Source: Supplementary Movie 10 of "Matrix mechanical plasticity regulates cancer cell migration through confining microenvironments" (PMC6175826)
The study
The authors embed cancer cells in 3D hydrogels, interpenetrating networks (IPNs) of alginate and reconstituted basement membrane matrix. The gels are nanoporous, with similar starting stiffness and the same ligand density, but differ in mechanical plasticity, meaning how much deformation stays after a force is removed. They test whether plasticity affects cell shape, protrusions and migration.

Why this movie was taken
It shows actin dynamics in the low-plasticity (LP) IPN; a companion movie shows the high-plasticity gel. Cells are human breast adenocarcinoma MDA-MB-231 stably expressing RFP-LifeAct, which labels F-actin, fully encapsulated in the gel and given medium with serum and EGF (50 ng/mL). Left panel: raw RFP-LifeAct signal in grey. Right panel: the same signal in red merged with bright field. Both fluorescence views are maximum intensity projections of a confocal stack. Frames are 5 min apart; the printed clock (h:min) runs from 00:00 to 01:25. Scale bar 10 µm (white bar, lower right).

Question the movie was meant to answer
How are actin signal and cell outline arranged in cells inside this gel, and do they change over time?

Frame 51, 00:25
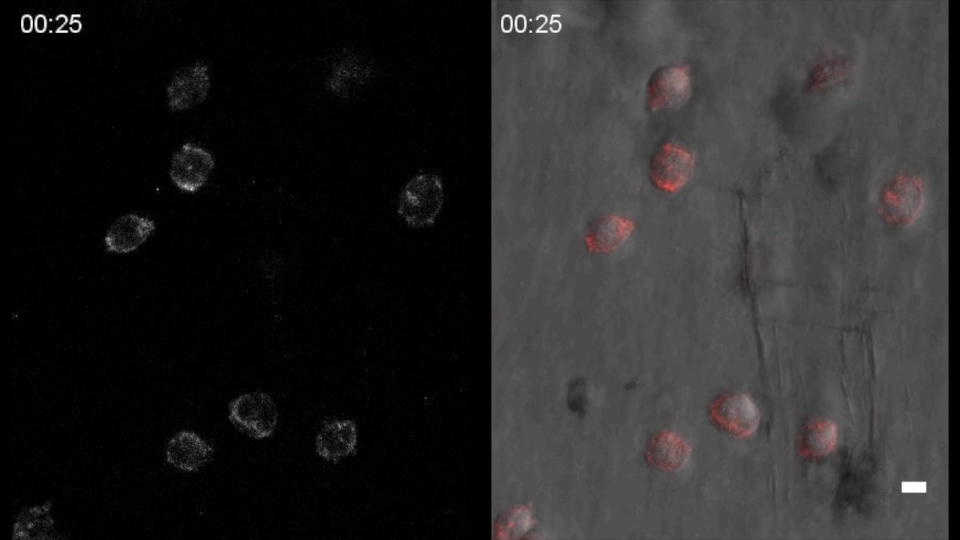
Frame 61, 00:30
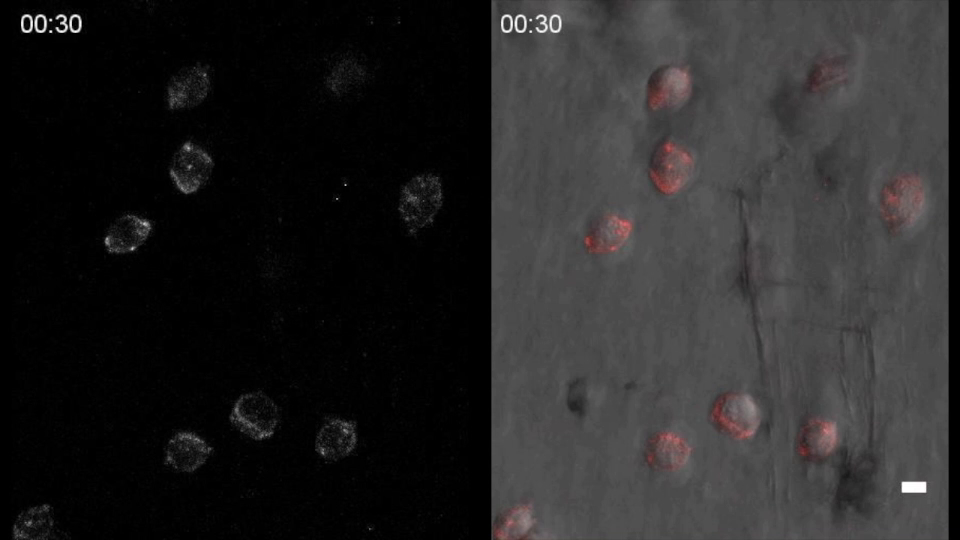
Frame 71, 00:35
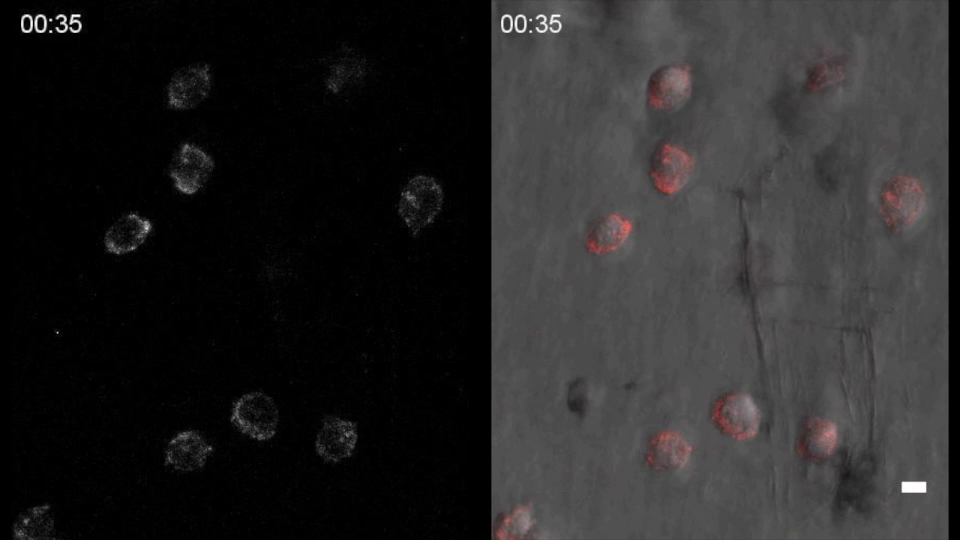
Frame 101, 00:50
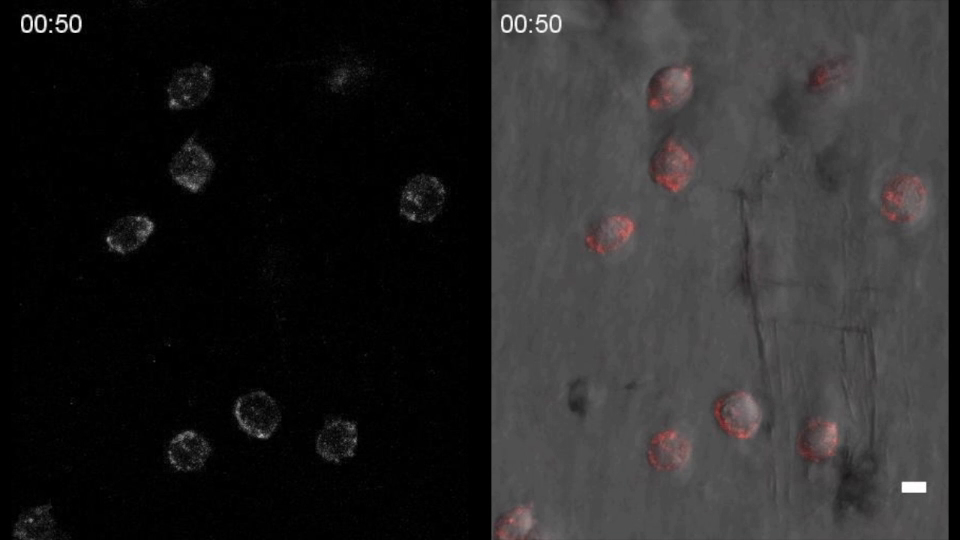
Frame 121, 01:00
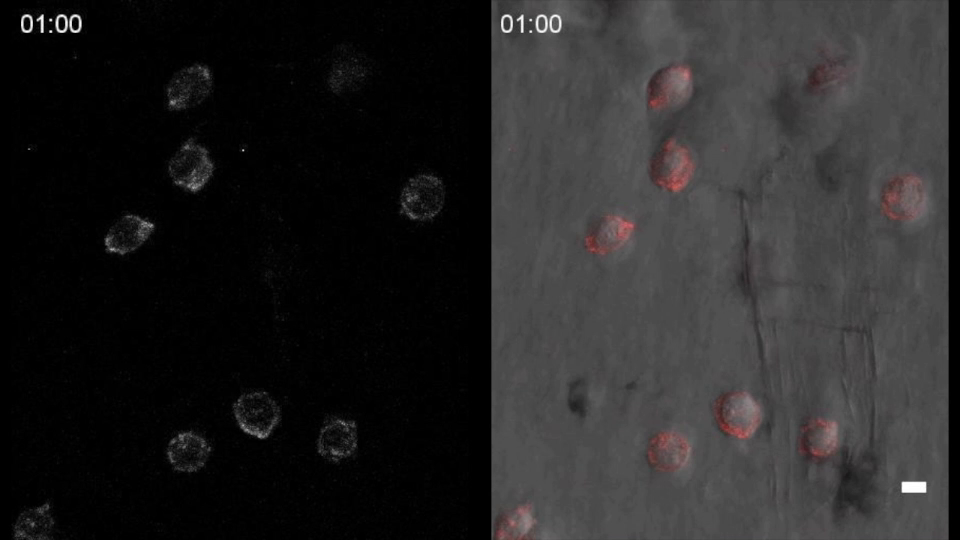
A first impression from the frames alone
The only clearly shifting cell moves away from its F-actin band and toward a gel crease. Seen: LifeAct gathers along the lower-left side from about 00:20. That edge then draws in, and the cell ends about 2 µm toward its actin-poor side, while most other cells move less than 1 µm. The actin-poor side faces the foot of a long crease several micrometres away. Inference: the band could be a contractile rear, and the crease could be a local weak plane or gap that gives way. If so, small movement in an elastic gel may depend on local defects rather than on a protruding front. Rolling, or gel relaxation around the crease, could also explain the shift.

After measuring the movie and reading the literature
Rounded cancer cell draws in its actin-rich side
In a gel where cancer cells barely move, 1 of 9 round cells gathered actin on its lower-left side, drew its left edge in by about 2.5 µm and slid about 1.7 µm to the right while the nearby gel moved 0.2 µm or less, but nothing shows that a nearby crease, or contraction of the actin band, caused this.

The tests needed to claim contraction or a crease effect (myosin marker, z-stack, beads, inhibitor) cannot be run here, and the one dynamic test available came out negative: actin asymmetry does not predict velocity in this cell or the other eight. What follows is one event in 1 of 9 cells.

In this low-plasticity gel the cells are rounded and nearly still. The movie has 18 distinct time points. After removing a common drift of at most 0.4 µm, the middle lower cell ends 1.7 µm to the right, while 7 of the other 8 cells shift 0.5 µm or less. Bright field agrees without using the actin label. The movement is real but not unique: the right-hand cell shifts 1.3 µm as it loses its pointed lower end, without a band.

Until 15 min LifeAct is diffuse with a lower-right patch. At 20-25 min an arc appears at the lower left, giving the strongest asymmetry of the nine. It first lies 3-5 µm inside a faint outer outline, which closes onto it by 50-60 min. The left edge comes in 2.3-2.8 µm; the right edge goes out mostly later, by 1.2-2.0 µm.

Direction fits poorly. Straight away from the band would be up and right; the cell goes right, then down, about 60 deg off. The band also moves round the cell, so rolling in depth, hidden by the maximum projection, is a serious rival (about 30% against 55% for retraction).

The crease idea is unsupported. Gel between cell and crease moves 0.2 µm or less, by a method that does recover the drift. Of two cells near creases one moves and the one within the crease ladder moves 0.07 µm.

Other movies show 0 of 3 repeats, and are weak tests. In two low-plasticity tracking movies, shifts of at least 1.7 µm in 80 min make up 5-18% of intervals, noise included. In the high-plasticity movie 7 objects show no consistent band-opposite rule.

The paper reports rounded, mostly immobile LP cells, cites this movie for puncta and appears to crop it around two other cells; LP examples show asymmetric cortical actin. Supplementary image pages, including Supplementary Fig. 7, were not viewed. Rear-driven MDA-MB-231 movement in Matrigel is already described, as cited in PMC6853323 and PMC4598863; the original could not be opened.

Verdict: a real, small event of a known kind; mechanism untested.

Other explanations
1. Rolling or tilting in 3D, with the arc an off-equator cap in the maximum projection: about 30%. For: the band starts inside the outline and moves round the cell; in-plane rotation sums to -30 deg versus -4 deg in one neighbour, though -16 deg in another. Against: the outline retracts and the two bright-field halves move by different amounts. Needs a z-stack; cannot be run.
2. Crease as a weak plane that gives way: about 4%. For: rightward step; crease foot roughly 3 µm from the right edge (my reading of a check, not a fitted distance). Against: crease and intervening gel stay still; the neighbouring cell inside the crease ladder moves 0.07 µm; the late movement is downward. One near-crease cell moves, one does not: 1 of 2, so no bias can be tested.
3. Gel relaxation or stage drift: about 2%; local texture tracking is against it.
4. Segmentation or LifeAct-brightness artefact: about 3%; bright field shows the same shift.
5. Slow focus change: about 3%; neighbours' bright field is unchanged.
Remainder: not covered by these.

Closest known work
Nearest opened: PMC6853323 (passages read). Same: MDA-MB-231, LifeAct, 3D gel, round cells slowest with very short displacements, and a rear-driven form seen occasionally, credited to Poincloux et al. Differs: collagen, 20-min frames, no band-then-retraction timing in the passages read. PMC12148041 (passages read): stochastic cortical actomyosin waves at the rear compress round Drosophila fat body cells; same logic, but fast swimming cells with genetic tests. PMC4598863 (passages read): Dictyostelium rear cortical actin sheath; cites MDA-MB-231 in 3D Matrigel driven by blebbing at the trailing edge. PMC3033302 (Poincloux 2011, 'Contractility of the cell rear drives invasion of breast tumor cells in 3D Matrigel'): opening tried, not available, NOT read; probably the true nearest. Source PMC6175826: LP cells rounded, immobile. Left as new: only the timing in one cell in a low-plasticity alginate-matrix gel. A search on cracks or defects guiding cells found no match (titles and openings only).

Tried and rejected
Gel-texture motion as the cause: rejected. Crease attraction: one near-crease neighbour moves 0.07 µm. Polarity-velocity coupling: no signal in the target cell or the other eight (cos -0.29 to +0.25), nor consistently in HP Movie 11 (-0.31 to +0.16, a check, drift there from one texture window only). In-plane rotation: inconclusive. Texture window just below the cell: jumps of 4-6 µm, registration failures beside a moving cell shadow, discarded. Edge readings at threshold 20 and some angular sectors break up on the dim right side, not used. Checks and part of 22 crashed; rerun as checks.

